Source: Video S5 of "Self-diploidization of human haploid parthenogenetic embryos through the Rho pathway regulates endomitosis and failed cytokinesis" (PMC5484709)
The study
The authors activate donated, in vitro matured human oocytes without sperm (calcium ionophore A23187, then puromycin or 6-DMAP). Haploid parthenotes are those that extrude the second polar body and have one pronucleus. They are filmed from the pronuclear stage in an Embryoscope incubator, and the first three cleavages are annotated and compared with those of normally fertilized embryos. The study asks whether, when and how haploid embryos change ploidy.

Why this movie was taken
It is one of five example recordings of cleavage behaviour in haploid parthenotes, each showing a single embryo. Transmitted-light greyscale, no fluorescent marker or stain; one panel, with the embryo in a round culture well. Labels: "Well 11" at lower left and a clock in hours at lower right, running from 42.5 h to 68.4 h (the zero point of the clock is not stated). Images were recorded every 10 min. No scale bar.

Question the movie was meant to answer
How do the cells of this haploid embryo behave over this part of early cleavage, in number, shape and visible nuclei?

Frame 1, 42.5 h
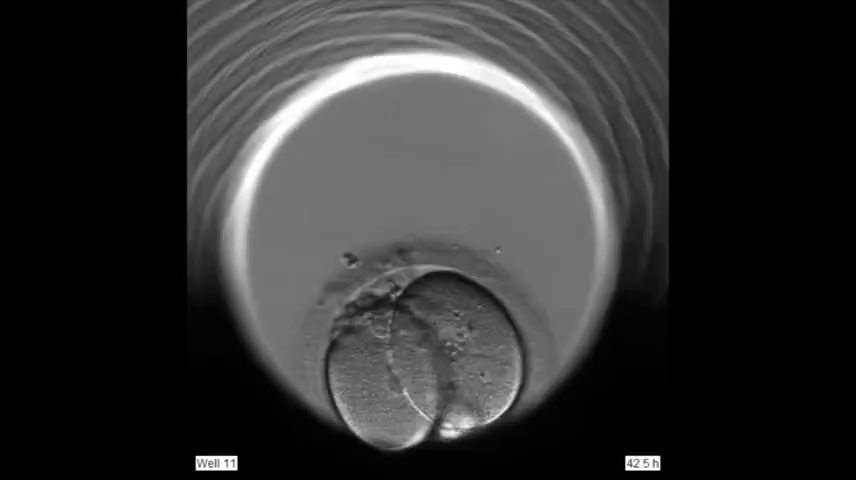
This is a human embryo with no paternal contribution: an oocyte activated by a calcium rise and kinase or protein-synthesis inhibition, which expelled its second polar body and kept one maternal chromosome set. The zona pellucida encloses the cells, and cleavage divides the large egg cytoplasm without growth, running mainly on stored maternal RNA and protein. Normally each blastomere replicates its DNA, builds a spindle, separates the chromatids and pinches in two, so cell number and nuclear number rise together. In fertilized human eggs the sperm usually brings the centrioles; a parthenote must organise its spindles without them. If nuclear division and cytokinesis come apart, or a cell copies its DNA without dividing, a haploid cell can become diploid, and counting cells and nuclei over time is how this movie can catch that.

The embryo is now at the two-cell stage, apparently between divisions: two large, smooth, rounded blastomeres of similar size overlap along the light path, and neither has a furrow. Small bodies beside them under the zona are probably polar bodies or cytoplasmic fragments. One cell holds a central cluster of granules or vacuoles, possibly around a nucleus, but I cannot identify a definite nucleus in either cell, and ploidy cannot be read from this image.

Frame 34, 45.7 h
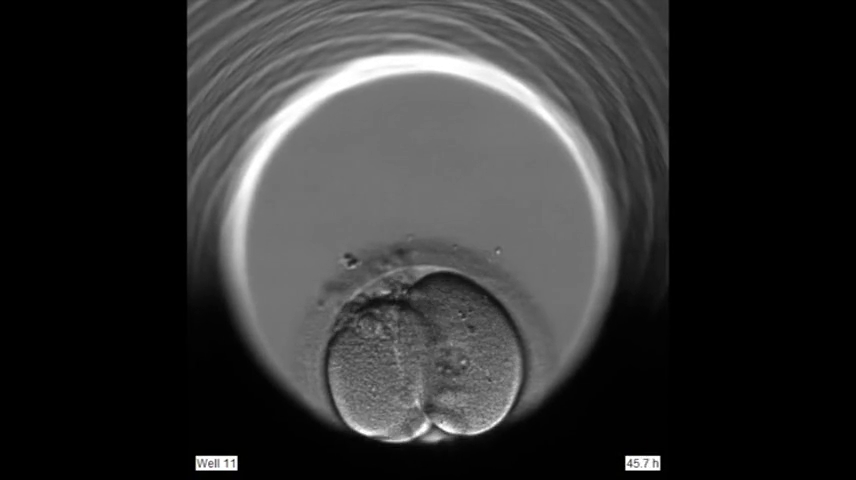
The embryo remains at two cells, but the blastomeres are rearranging their shared contact. For the first two hours they stay broadly overlapped, with both crossing membranes distinct. In roughly the last hour the overlap narrows, the membrane lines fade through the middle, and the cells lie more side by side with a notch between them at one end. That notch marks the existing cell boundary, so it is not evidence of a new cleavage furrow.

Cortical actomyosin tension and cell adhesion set the shape of such contacts, so a change in either, or a simple roll inside the zona, probably explains the shift. The fading membranes could also reflect early loss of the partition, but a boundary seen edge-on or out of focus would look similar, so fusion is not shown. The granule cluster in one blastomere has loosened and drifted toward the contact, suggesting cytoplasmic movement or cell rotation. No nucleus is clear enough to tell whether mitosis has begun.

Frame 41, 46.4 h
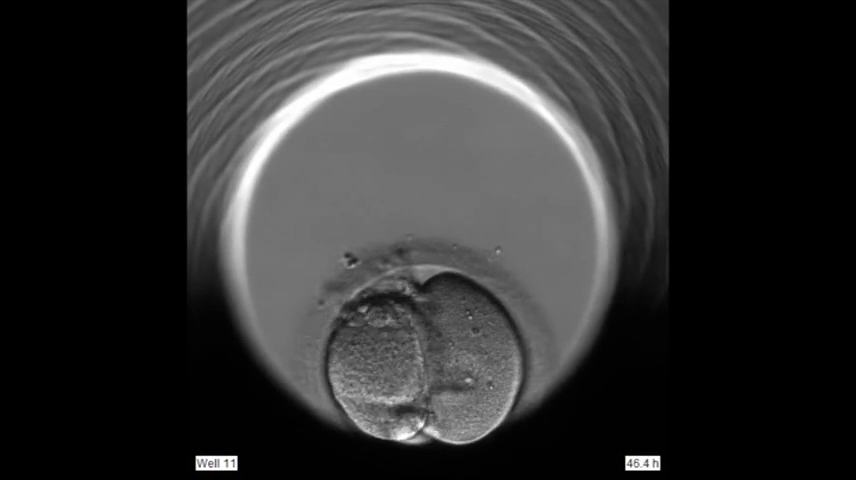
The two blastomeres are still separate cells, and the left-hand one, beside the polar bodies or fragments, is reorganising its interior. The partition that had faded comes back as a nearly continuous line along the contact by 46.2 to 46.4 h, so the earlier fading was more likely a tilted or out-of-focus boundary than early fusion.

In this left-hand cell, which I will call granule-rich although it is not the one with the central cluster, coarse granules collect in a cap at the end beside the fragments. The finer cytoplasm becomes a central mass with a sharp edge, leaving a clearer zone at the opposite end, most distinct at 46.4 h. Microtubules and actin move organelles, and cytoplasm often sorts like this around mitosis, so this cell may be preparing to divide; rotation or an overlapping fragment could look similar.

Its partner stays more uniform. The bright bodies of its central cluster now sit below a pale, curved patch. In another recording of this study, a haploid pronucleus looks much like this, with a pale rim over bright precursor bodies, so this is probably the partner's interphase nucleus, although its rim is incomplete. A short dark line running inward from the contact is too shallow to call a cleavage furrow.

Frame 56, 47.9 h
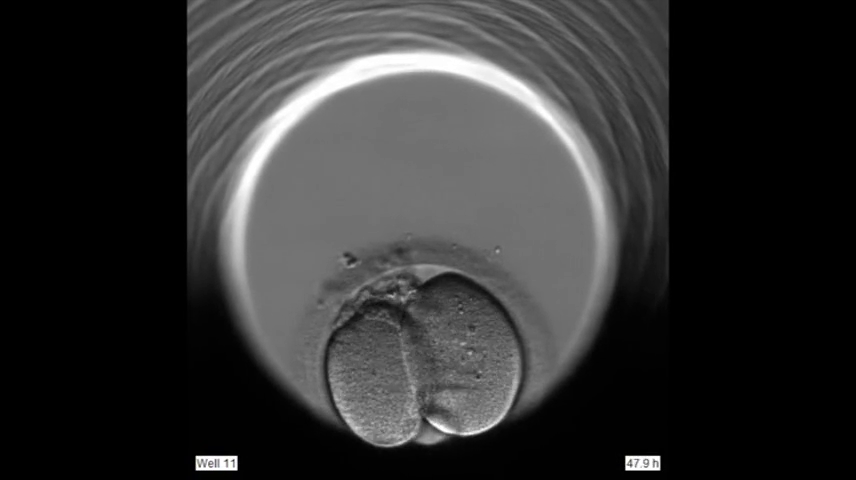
The granule-rich blastomere pulls its cytoplasm inward and then relaxes, ending as one cell. Its granular mass shrinks until about 46.9 h, leaving a clear zone inside a thin outer outline, mostly at the end away from the fragments. It then refills that space within about 40 minutes, leaving an elongated cell with even cytoplasm. A transient actomyosin contraction that squeezed the granular cytoplasm away from a clear, bleb-like region would fit. It could also be an abortive attempt at cytokinesis, but no furrow or daughter nuclei show this, and cells overlapping in depth could look similar.

Small round bodies now line the zona outside this cell, so the coarse cap I placed inside it was probably, at least partly, overlapping or newly shed fragments. The partner stays whole; its short dark line persists without deepening into a furrow across the cell, while the notch at the shared contact sharpens. The bright bodies of its probable nucleus remain near the cell centre throughout, so it is probably still in interphase. The embryo still has two blastomeres.

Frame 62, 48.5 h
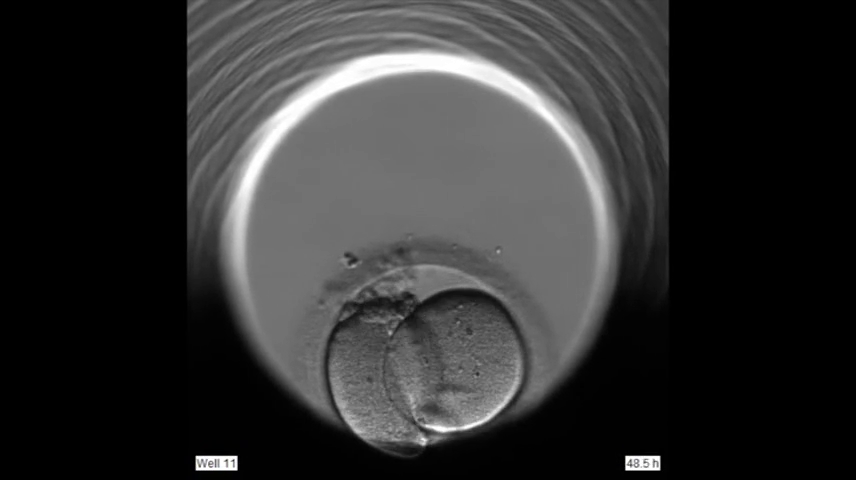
The right-hand blastomere probably enters mitosis: it rounds up as the bright bodies of its probable nucleus disperse, while its granule-rich partner deforms around it and both remain whole cells. Between 47.9 and 48.5 h the central group thins to a few scattered specks, as expected if the nuclear envelope breaks down. Over the same 40 minutes the right cell steadily draws back from the zona, going from a tall oval to nearly a sphere. From about 48.4 h its curved edge shows clearly through its partner, so the two now overlap in depth as separate cells, which argues further against fusion.

Rising cortical actomyosin tension would produce this rounding, as cells commonly do on entering mitosis. Loosened adhesion or a roll inside the zona could contribute, a roll could also carry the bright bodies out of focus, and no spindle is visible, so mitosis is likely rather than shown.

The granule-rich cell stretches along the contact and, by 48.5 h, has a clear, thin-edged pocket beyond its granular cytoplasm, again at the end away from the fragments. A recurring bleb there favours repeated cortical contraction over a single failed cytokinesis, though this is still a guess. The dark line in the right cell has not become a furrow.

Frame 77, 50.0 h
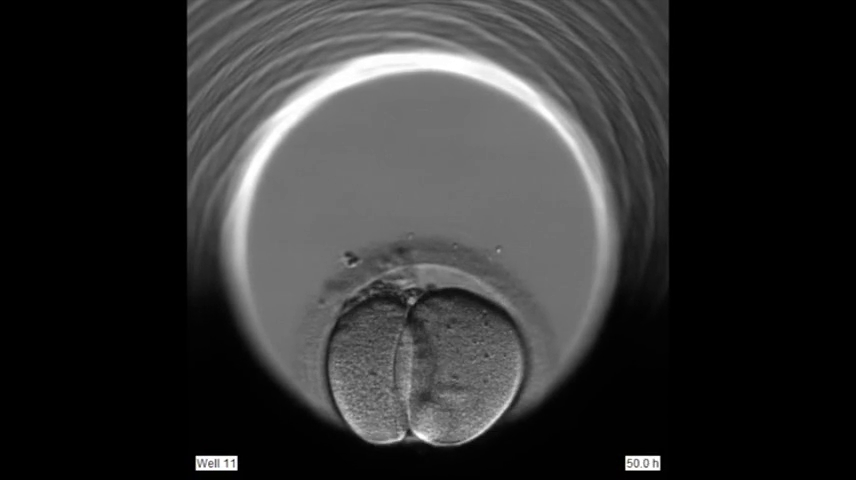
The right-hand blastomere gives up its rounded shape without dividing, and both cells settle into a more even side-by-side contact. From about 49.0 h its flank away from the contact flattens into a straight edge with a blunt corner, lasting until about 49.7 h, then bulges out smoothly by 50.0 h as the cell lengthens along its partner. Space seems to lie between that edge and the zona, so uneven cortical actomyosin tension probably pulled it straight.

The granule-rich cell retracts its clear pocket only between 49.7 and 50.0 h, and its other end spreads against the fragments, which now form a thinner layer. Relaxing tension or renewed adhesion could explain both changes.

The overlap narrows to a slim lens, with notches at both ends of the existing boundary. The earlier rounding has not led to cleavage so far. The bright bodies of the probable nucleus do not return, so the right cell may still be in mitosis; in another haploid recording of this study, cleavage follows loss of the pronucleus by about three hours. Mitotic exit without cytokinesis is also possible. The short dark line keeps the same place and strength while the cell changes shape around it, so it is probably a fixed optical shadow and not a furrow.

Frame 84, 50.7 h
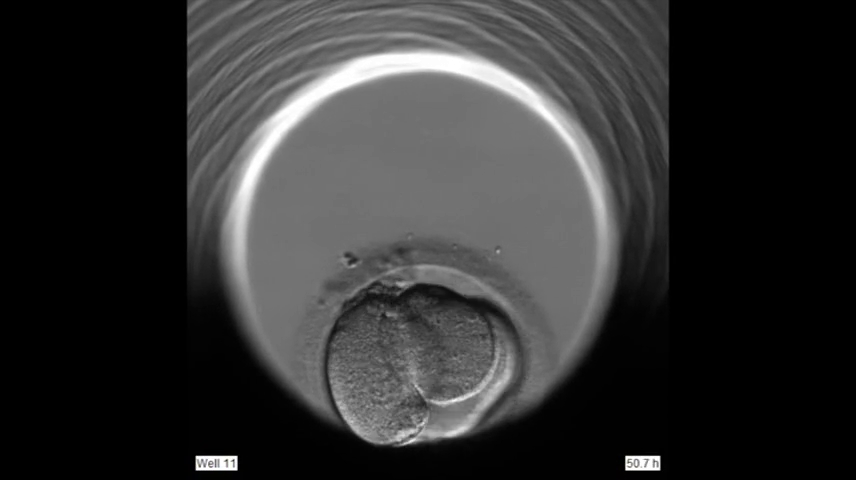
The right-hand blastomere contracts abruptly, doing on a larger scale what its partner did earlier. The embryo stays calm, with two cells side by side, until about 50.4 h. By 50.5 h the right cell's outer flank buckles inward near the end away from the fragments. By 50.7 h its granular cytoplasm has drawn into a smaller, sharply edged mass, leaving a clear zone inside a thin outer outline. A surge of cortical actomyosin contraction that drove clear fluid into a large bleb would fit. The one-sided dent could also be the start of an ectopic or abortive furrow, but it did not deepen to split the cell.

The left blastomere bulges into the vacated side, and their partition fades except near that end. Tilt and overlap in depth probably explain this, as before, but cytoplasm passing between the cells cannot be excluded. I see no new daughter cell and no definite nucleus, so whether this contraction accompanies mitosis remains open.

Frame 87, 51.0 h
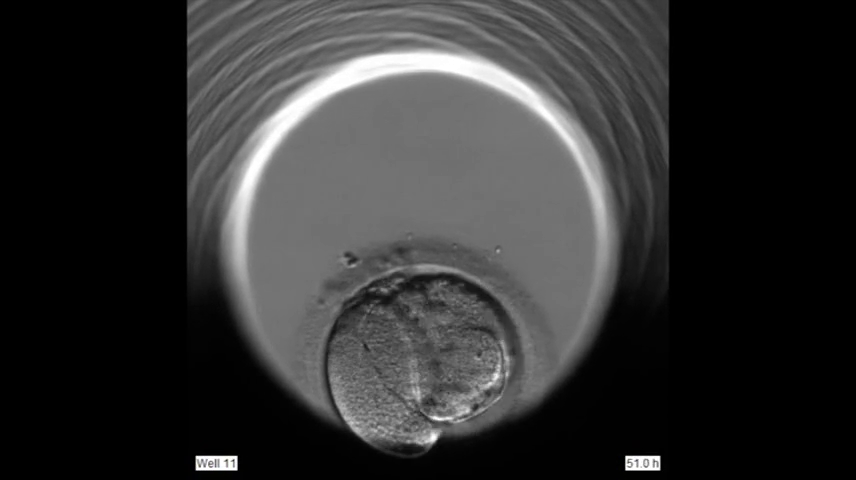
The right-hand blastomere rounds up at the peak of its contraction, then relaxes within about 10 minutes, still without clearly dividing. At 50.9 h its granular cytoplasm is a compact, nearly round mass, and the clear space beside it has a crumpled, angular outer edge. By 51.0 h granular cytoplasm has spread back almost to the zona and the clear space is mostly gone. A bleb that deflates and refills as cortical actomyosin tension drops fits this speed, repeating the partner's earlier cycle.

The right cell's inner edge reappears as a long curve through the left blastomere and persists at 51.0 h. The two therefore overlap as separate cells, making the cytoplasmic mixing I left open less likely. The left cell now forms a clear, thin-edged pocket at its end away from the fragments.

A short curved line enters the right cell from its outer flank. It could be a fold, the edge of incomplete refilling, or an early furrow. No definite nucleus is visible.

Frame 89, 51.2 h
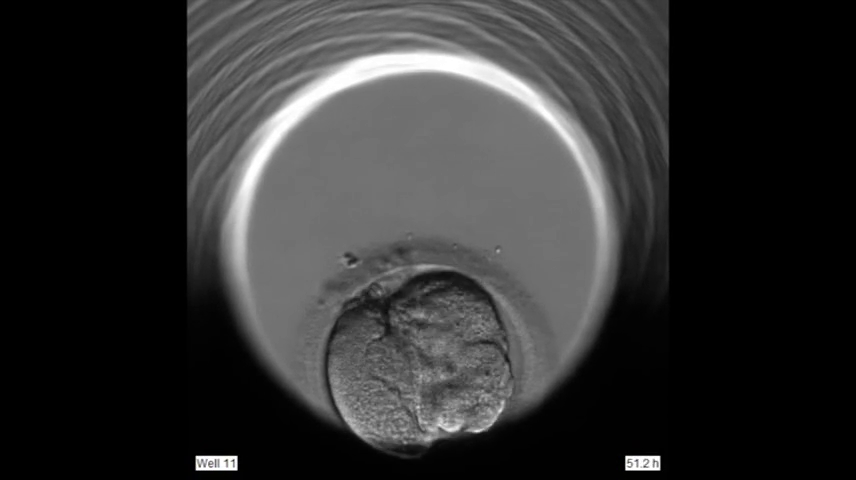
The right-hand blastomere has gone from relaxing to an active, uneven contraction of its surface, which may be the start of cytokinesis. Within about 10 minutes, its smooth end away from the fragments breaks into small scalloped lobes, and the curved line from its outer flank becomes darker and meets a crease in the cell edge. This strengthens the furrow reading over incomplete refilling, although the line does not cross the cell, so I still count two blastomeres.

In human embryos, membrane ruffling and several short-lived furrows can precede or accompany cleavage, particularly when the spindle positions the contractile actomyosin ring poorly. That could apply to a parthenote lacking sperm centrioles, but no spindle is visible here. Contraction without chromosome separation would look similar.

A deep cleft also opens beside the fragments. It probably marks the existing cell boundary, though a new furrow in either cell is possible. The left blastomere's clear pocket largely refills, and an irregular line still runs through it. No definite nucleus is visible.

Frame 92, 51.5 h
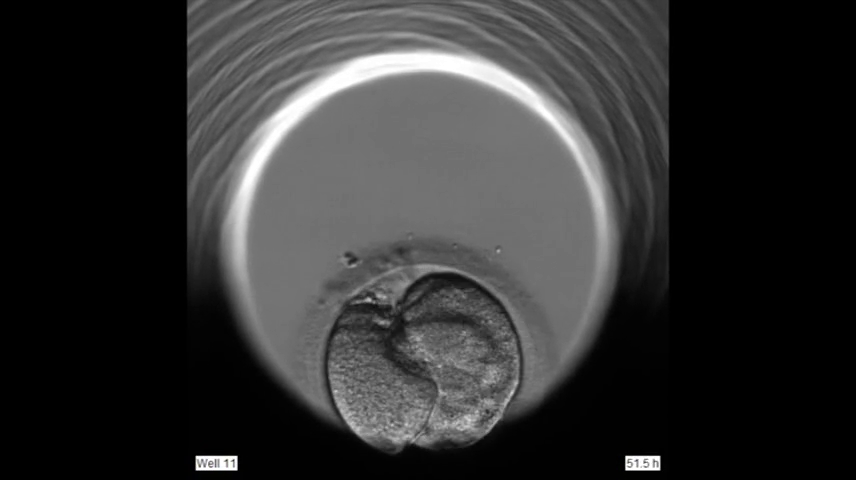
The right-hand blastomere stops ruffling as its furrow advances, and it is probably dividing into two. By 51.4 h its scalloped lobes have smoothed, and a thin line runs from the partition most of the way to the outer flank, near where the earlier furrow entered. Where it meets the partition, three cytoplasmic regions come together at one point, as they would at a junction of three cells.

By 51.5 h that line is no longer sharp and the outer flank is smooth and rounded. A dark arc instead curves through the right cell from the notch beside the fragments. It could be the edge of a daughter sliding above or below its sister, which would also carry the new boundary out of focus. A contractile ring that retreated before its membrane sealed would likewise remove the line, leaving one cell, with two nuclei if the chromosomes had separated, a route by which haploid cells can become diploid. The line was clear at only one time point, so a surface fold is not excluded either.

The left cell is smooth and undivided, its internal line gone. The sharp S-shaped partition argues against fusion of the two original cells. I see no definite nuclei.

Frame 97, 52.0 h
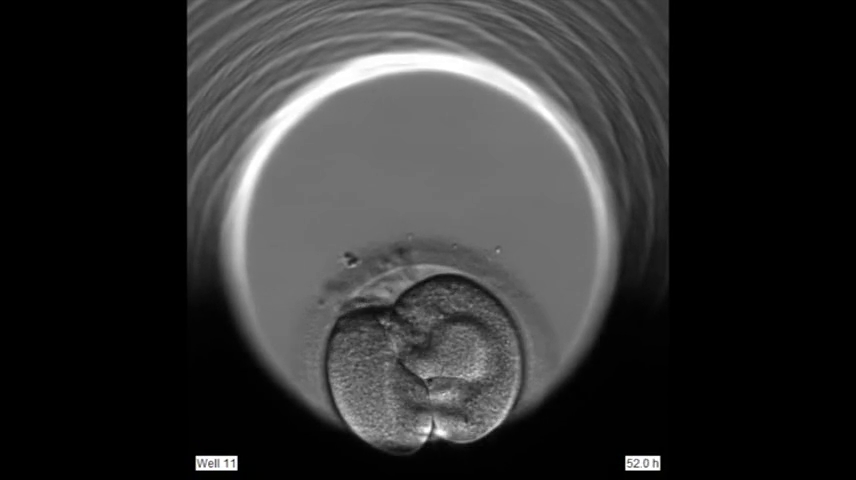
The right-hand blastomere is forming an internal boundary that lasts, so it is probably completing cytokinesis. A kinked membrane line appears in it at 51.7 h, close to where the line ran at 51.4 h, joins the partition by 51.9 h and is still sharp at 52.0 h. Over the same time, the dark arc tightens around a rounded granular mass that this line bounds on its other side.

A daughter cell rounding up above or below its sister fits best, because a closed, rounded outline is what a separating daughter would show. A furrow still cutting in from the contact side would also fit. However, the line stops short of the outer flank, which becomes smooth and unnotched, so a deep fold or incomplete cleavage remains possible, and a third cell is likely but not certain.

The left blastomere shows no furrow of its own, so the two original cells are out of step. The notch away from the fragments opens while the partition just inside it blurs, probably because the cells tilt as they rearrange. No definite nucleus is visible, so chromosome segregation remains unknown.

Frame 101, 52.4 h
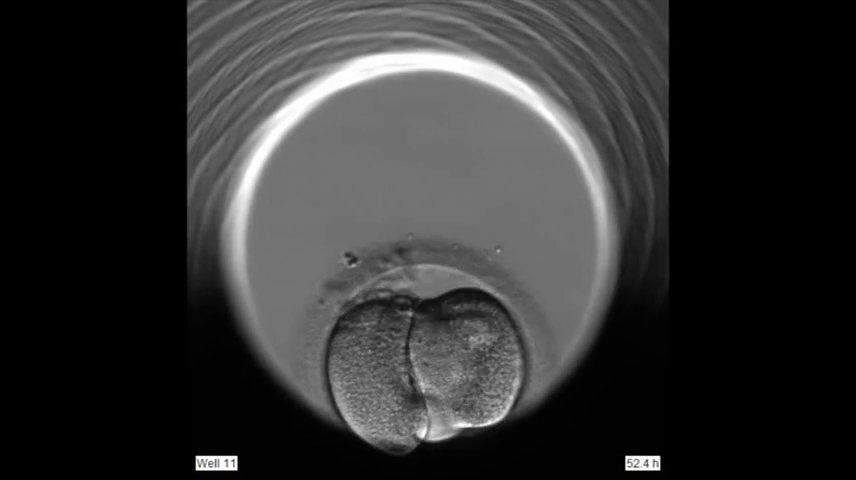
The right-hand blastomere's new daughter probably slips out of the focal plane, so its boundary disappears from view although the division has probably not reversed. The kinked line is reduced to a short stub on the partition by 52.2 h and is gone by 52.4 h, and the dark arc flattens into a streak, then into a band under the cell's fragment-side edge. Yet a lighter, rounded area with a darker border still lies against the contact. A daughter above or below its sister would look like this, and so would a deep fold relaxing, so a regressed furrow is not excluded. A pale mottled patch near the fragment-side end has no envelope and I cannot call it a nucleus.

The cell still contracts: it draws back from the zona beside the fragments, and a clear, thin-edged pocket forms at its other end, probably another bleb. The partition with its undivided left neighbour runs unbroken between the notches, which argues against fusion of those two. Only two blastomeres are in focus, and a third is probably hidden in depth.

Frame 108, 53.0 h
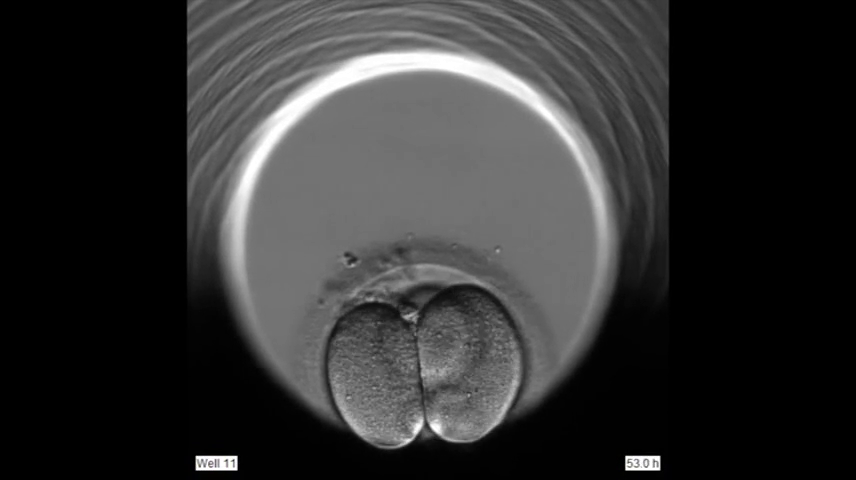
The embryo now appears to have three cells: the right-hand blastomere ends its contractions as a smaller daughter settles, out of focus, across the contact between it and its left neighbour. From 52.5 h a dark crescent spans the gap between the two large cells beside the fragments, outside both of their outlines. By 52.7 to 53.0 h blurred edges lie in both large cells, one on each side of the partition, and join into a rounded outline about as wide as the right cell's short axis. It is far too large for a nucleus, and crosses a sharp partition, so it is neither cytoplasm of one cell nor a fold. A daughter born in the division of 51.2 to 52.0 h and pushed above or below the others fits best.

Granular cytoplasm refills the right cell's clear pocket mostly by 52.7 h, and the last flat corner rounds out by 53.0 h, as expected when cortical actomyosin tension falls after cleavage. The left blastomere also becomes a smooth oval, and the partition, kinked and blurred at 52.5 h, straightens into one continuous line.

The short dark streak beside the contact stays where it was before the division, although the cells have rearranged, so it is probably a fixed optical shadow. A paler area in the right cell has no envelope, so I cannot tell whether chromosomes separated evenly.

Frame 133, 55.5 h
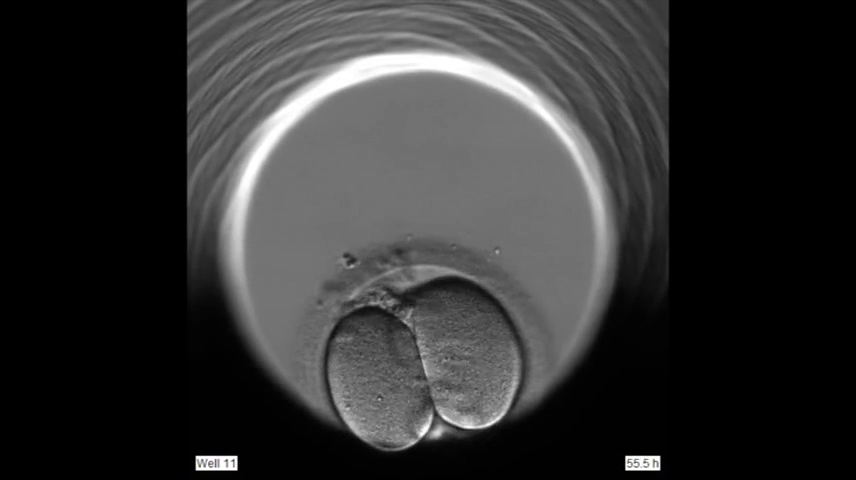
The third cell persists for more than two hours and then abruptly merges, most likely with its sister, the right-hand blastomere. Through 55.2 h its blurred rounded edge holds almost the same place in both large cells, across their partition, and the dark crescent beside the fragments continues as its far side. Such a steady position suggests a quiet, separate cell lying above or below the other two.

Between 55.2 and 55.4 h the edge vanishes from the right cell within one 10-minute interval. By 55.5 h the right cell has filled the crescent's place with a fuller fragment-side end, and its cytoplasm is even. Membrane fusion between the sisters, or reopening of a bridge that never sealed, would explain this speed; the movie cannot separate the two. A roll is less likely, because the two large cells barely move. The right cell's traced outline does not widen measurably, so the added cytoplasm must lie mainly in depth. In fertilized human embryos, such refusion of separate cells is known as reverse cleavage (PMC9356443).

Merging would put two haploid chromosome sets in one cell, but no nuclei are identifiable, so diploidy is not shown. A faint arc remains in the left blastomere, probably where the enlarged sister still lies across it. The left blastomere stays separate behind a sharp partition.

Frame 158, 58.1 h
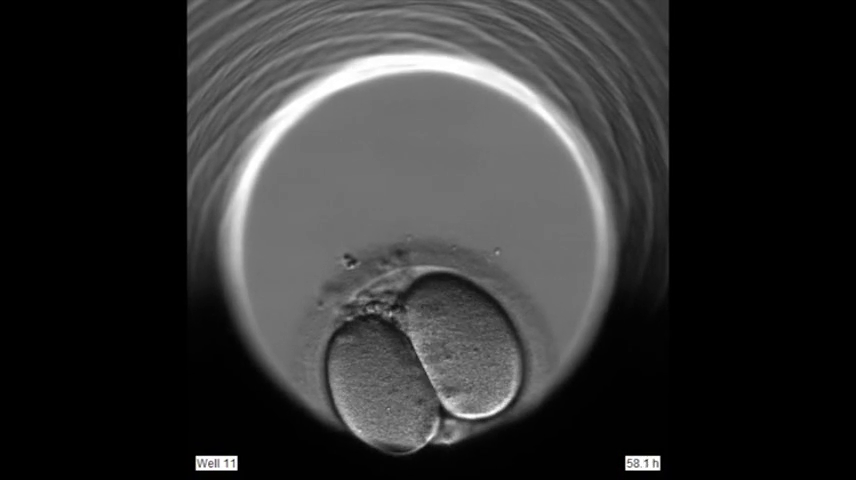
The embryo stays at two cells and the third does not return, so the merging at 55.2 to 55.5 h is lasting. The arc left in the left blastomere sharpens around 56.6 h into one side of a lens along the partition and is gone by about 57.2 h. Two overlapping cells make such a lens, so it was probably the edge of the merged right-hand cell lying across its neighbour until they slid apart. No ring reappears even as the cells shift. Their even cytoplasm and smooth free edges suggest a quiet cortex, probably interphase or a pause, though no nucleus is visible to confirm this.

The shared contact still moves. Around 56.7 to 57.2 h the left cell broadens, the partition tilts into two lines, and the notch away from the fragments sharpens. By 58.1 h the cells have lengthened again and slid past each other along one clean partition, the left away from the fragments and the right toward them. Changing adhesion and cortical tension, or a passive roll, could explain this reversible shift; neither cell forms a furrow. A small body in the notch away from the fragments is probably another fragment or a polar body.

